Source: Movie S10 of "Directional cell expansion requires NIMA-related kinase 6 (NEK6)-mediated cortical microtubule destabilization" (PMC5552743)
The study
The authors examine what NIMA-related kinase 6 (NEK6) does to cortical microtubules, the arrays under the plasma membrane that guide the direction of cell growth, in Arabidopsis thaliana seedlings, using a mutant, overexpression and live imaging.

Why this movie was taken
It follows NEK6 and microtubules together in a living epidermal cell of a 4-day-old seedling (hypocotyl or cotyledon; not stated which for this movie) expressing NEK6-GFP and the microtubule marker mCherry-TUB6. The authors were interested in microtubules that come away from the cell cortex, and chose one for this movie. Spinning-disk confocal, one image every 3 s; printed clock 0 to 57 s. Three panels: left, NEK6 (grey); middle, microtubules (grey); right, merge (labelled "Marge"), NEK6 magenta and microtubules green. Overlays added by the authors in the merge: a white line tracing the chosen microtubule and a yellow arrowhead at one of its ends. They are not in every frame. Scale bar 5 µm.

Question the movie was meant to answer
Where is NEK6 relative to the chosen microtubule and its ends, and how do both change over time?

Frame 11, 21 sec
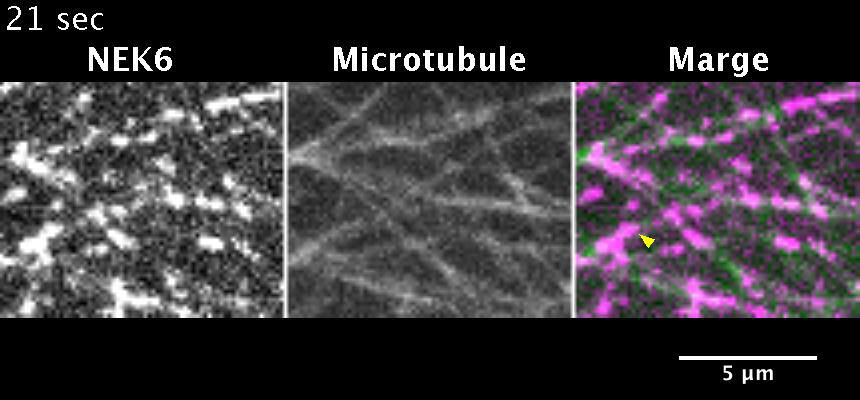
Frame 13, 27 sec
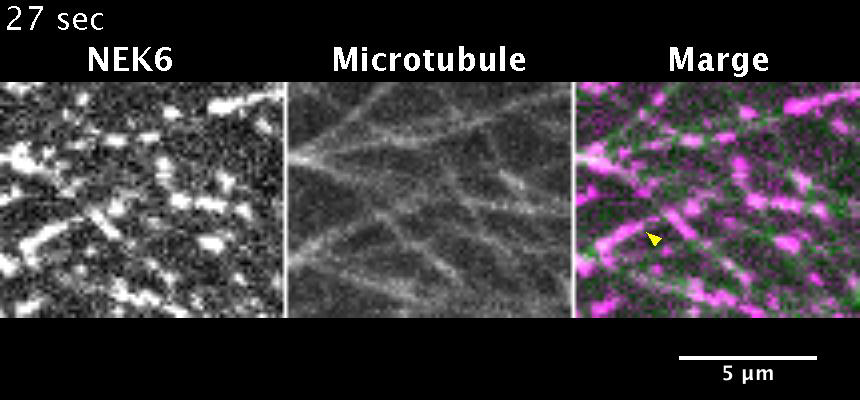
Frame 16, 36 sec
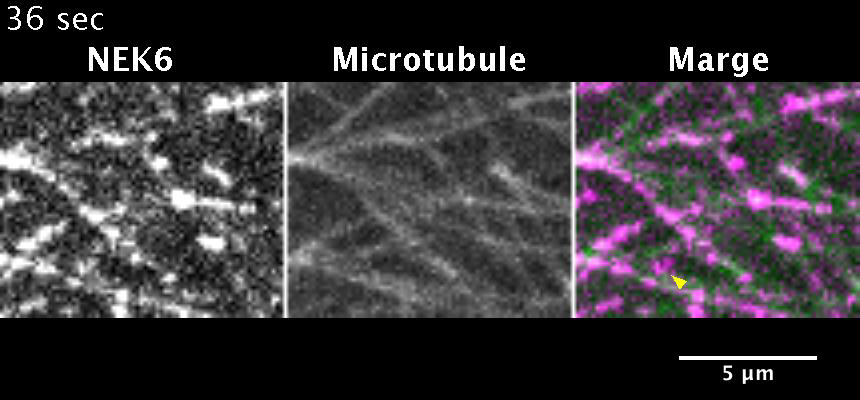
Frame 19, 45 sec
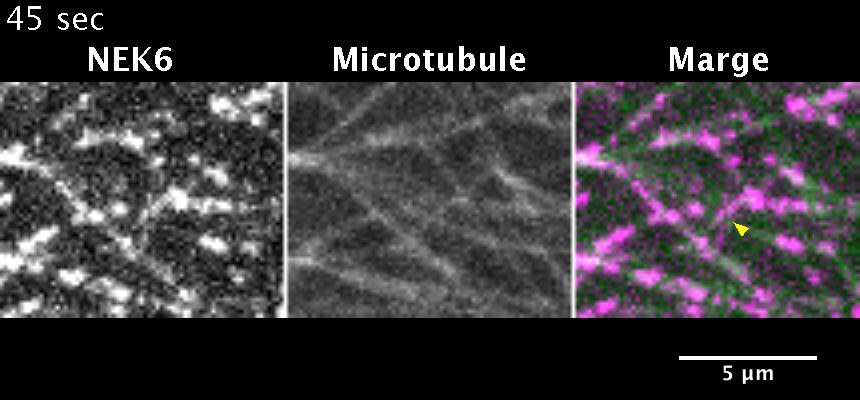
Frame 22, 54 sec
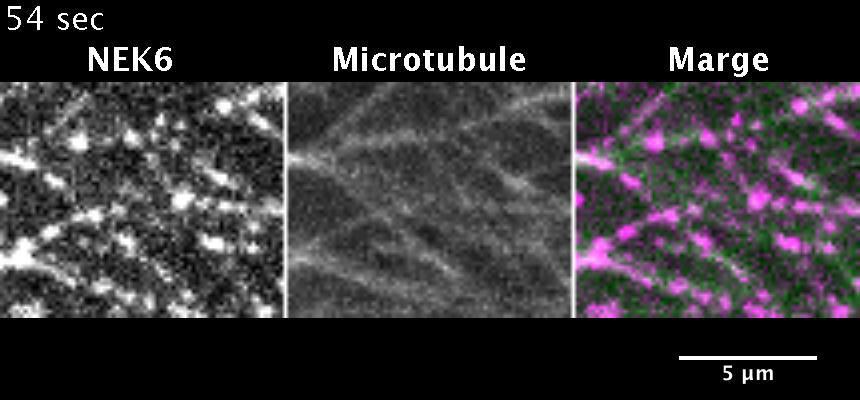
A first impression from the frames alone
One NEK6 spot stays at a microtubule crossover for over 30 s while NEK6 on both filaments redistributes. A NEK6 spot remains within a few tenths of a micrometre of this crossover from about 21 s to 57 s. It first looks like part of a rod on the crossing microtubule, then part of that filament's long coat, and from 48 s part of the row on the arching neighbour. The chosen end leaves the area during this time without removing it. The apparent spread of the basal row at 48 s is therefore partly a pre-existing crossover spot becoming joined to it. Two overlapping lattices would give more signal by simple addition, but retention through turnover on both arms hints at a preferred or stabilised site, as does the other long-lived cluster. Preference for crossovers is inference.

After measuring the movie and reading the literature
A NEK6 spot lingers where microtubules cross
In one movie, a place where two microtubules appear to cross carries the plant kinase NEK6 in 13 of 13 consecutive images (36 seconds by the movie clock), but equally lasting patches sit elsewhere in the same cell, so the crossing is not shown to be what holds it.

The test that would settle this, bleaching NEK6 on and off crossings, cannot be done from these movies, and the substitute, comparing dwell at crossings and on lattice, came out mixed. 

What is seen is one site in one movie. NEK6 occupies it in 13 of 13 frames from 21 to 57 s, within 0.27 µm of a crossing drawn from tubulin alone, and shuffled frames never give this (0 of 300). The patch looks like part of the descending filament's coat until about 45 s and then like part of the row rising from lower left. The reader's point that this row joins a patch already present is fair.

Three parts of the wording are not secured. The patch may not be one spot: it stretches or divides from 42 s. The crossing is not clear throughout: a detector saw it in 4 of the 13 frames, and each filament is faint for part of the time. And the duration depends on the clock: the movie says 3 s per frame, but Fig. 5m, apparently frames of this movie, is labelled in 2-s steps, which would make it 24 s.

Lasting NEK6 is common in this cell. Ten labelled locations stay occupied for the same 13 frames, and 5 of 96 spots last the whole minute; about a tenth of the microtubule area passes the same test. Some of the steadiest patches look like rods along filaments.

Across movies, crossing spots do not last longer in S6 at any threshold. In S7 and S9 their means are longer than tubulin-matched lattice at all three thresholds, with p<0.05 at only one of three in each. In S10 the result reverses with threshold, on 3 to 8 crossing spots that do not include this site. NEK6 is brighter at crossings in 4 of 4 movies, but so is tubulin; matching gives a mixed result, with an excess left in the brightest bins of S6 and S7. Saturation prevents an additive test here.

The paper already reports NEK6 at intersections and crossover sites, with or without kinase activity, and its kymographs show stationary NEK6. I found no dwell measurement in the passages read, so only this one lasting example is left as new. Katanin and SPIRAL2 are known at crossings.

My reading is a real, lasting NEK6 patch at a probable overlap of two coated microtubules, most simply ordinary stationary NEK6. Special retention at crossings remains possible, not shown.

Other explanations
1. The crossing retains or stabilises NEK6: about 25%. For: S7 and S9 means above; median NEK6 higher at detected crossings in 4 of 4 movies (2.73/1.90, 1.84/1.21, 2.00/0.94, 1.72/0.87 frame SD); Fig. 8b. Against: crossings have about twice the tubulin; in tubulin-matched bins the excess is small or absent in S10 and mixed in S6, S7 and S9 (in the brightest bin it remains in S6, 2.92/1.81, S7, 2.57/1.47, and slightly in S9, 2.53/2.20); no dwell difference in S6. In S10 the result flips with threshold: 6.0 vs 11.5 s (p=0.76), 33.0 vs 10.2 s (p=0.011), 6.8 vs 7.3 s (p=0.41), with 3, 3 and 8 crossing spots, none of them this site. Many S9 crossings lie in bundles. 
2. An end-bound patch: about 10%. For: at 57 s it looks like the last bead of the lower-left row. Against: it would have to stay put from 21 s; no end is visible in the faint tubulin. Not tested further. 
3. Noise or repeated frames: rejected. 
4. Display saturation hides fluctuation and prevents an additive test; it contributes to any reading.

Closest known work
PMC5552743 (source, passages opened): nearest. Same protein at intersections and crossover sites; no dwell time. What is left as new is one site occupied for 13 frames. 
PMC10095862 (passages opened): review; katanin accumulates at crossovers and SPIRAL2 forms dynamic aggregates there; same site, other proteins, no NEK6 in the passages read. 
PMC13714603 (passage opened): later NEK paper; NEK6 on cortical microtubules, nothing found on crossings. 
PMC3793865 (SPIRAL2 and severing; could not be opened). 
PMC8211667 (abstract only): katanin recruitment at nucleation sites.

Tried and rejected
Additive test: NEK6 at the site is about 0.7 of the summed arms, tubulin about 0.7 as well; not usable either way because of saturation and because arms were sampled with local maxima. Dwell tests (12 movie-threshold combinations, 3 with p<0.05, uncorrected) depend on threshold and on a detector that is weak in this crowded field and marks bundles in S9. My earlier draft said the three S10 crossing spots probably included this one; a check shows they do not. Nearest-peak tracking cannot follow identity after 42 s.

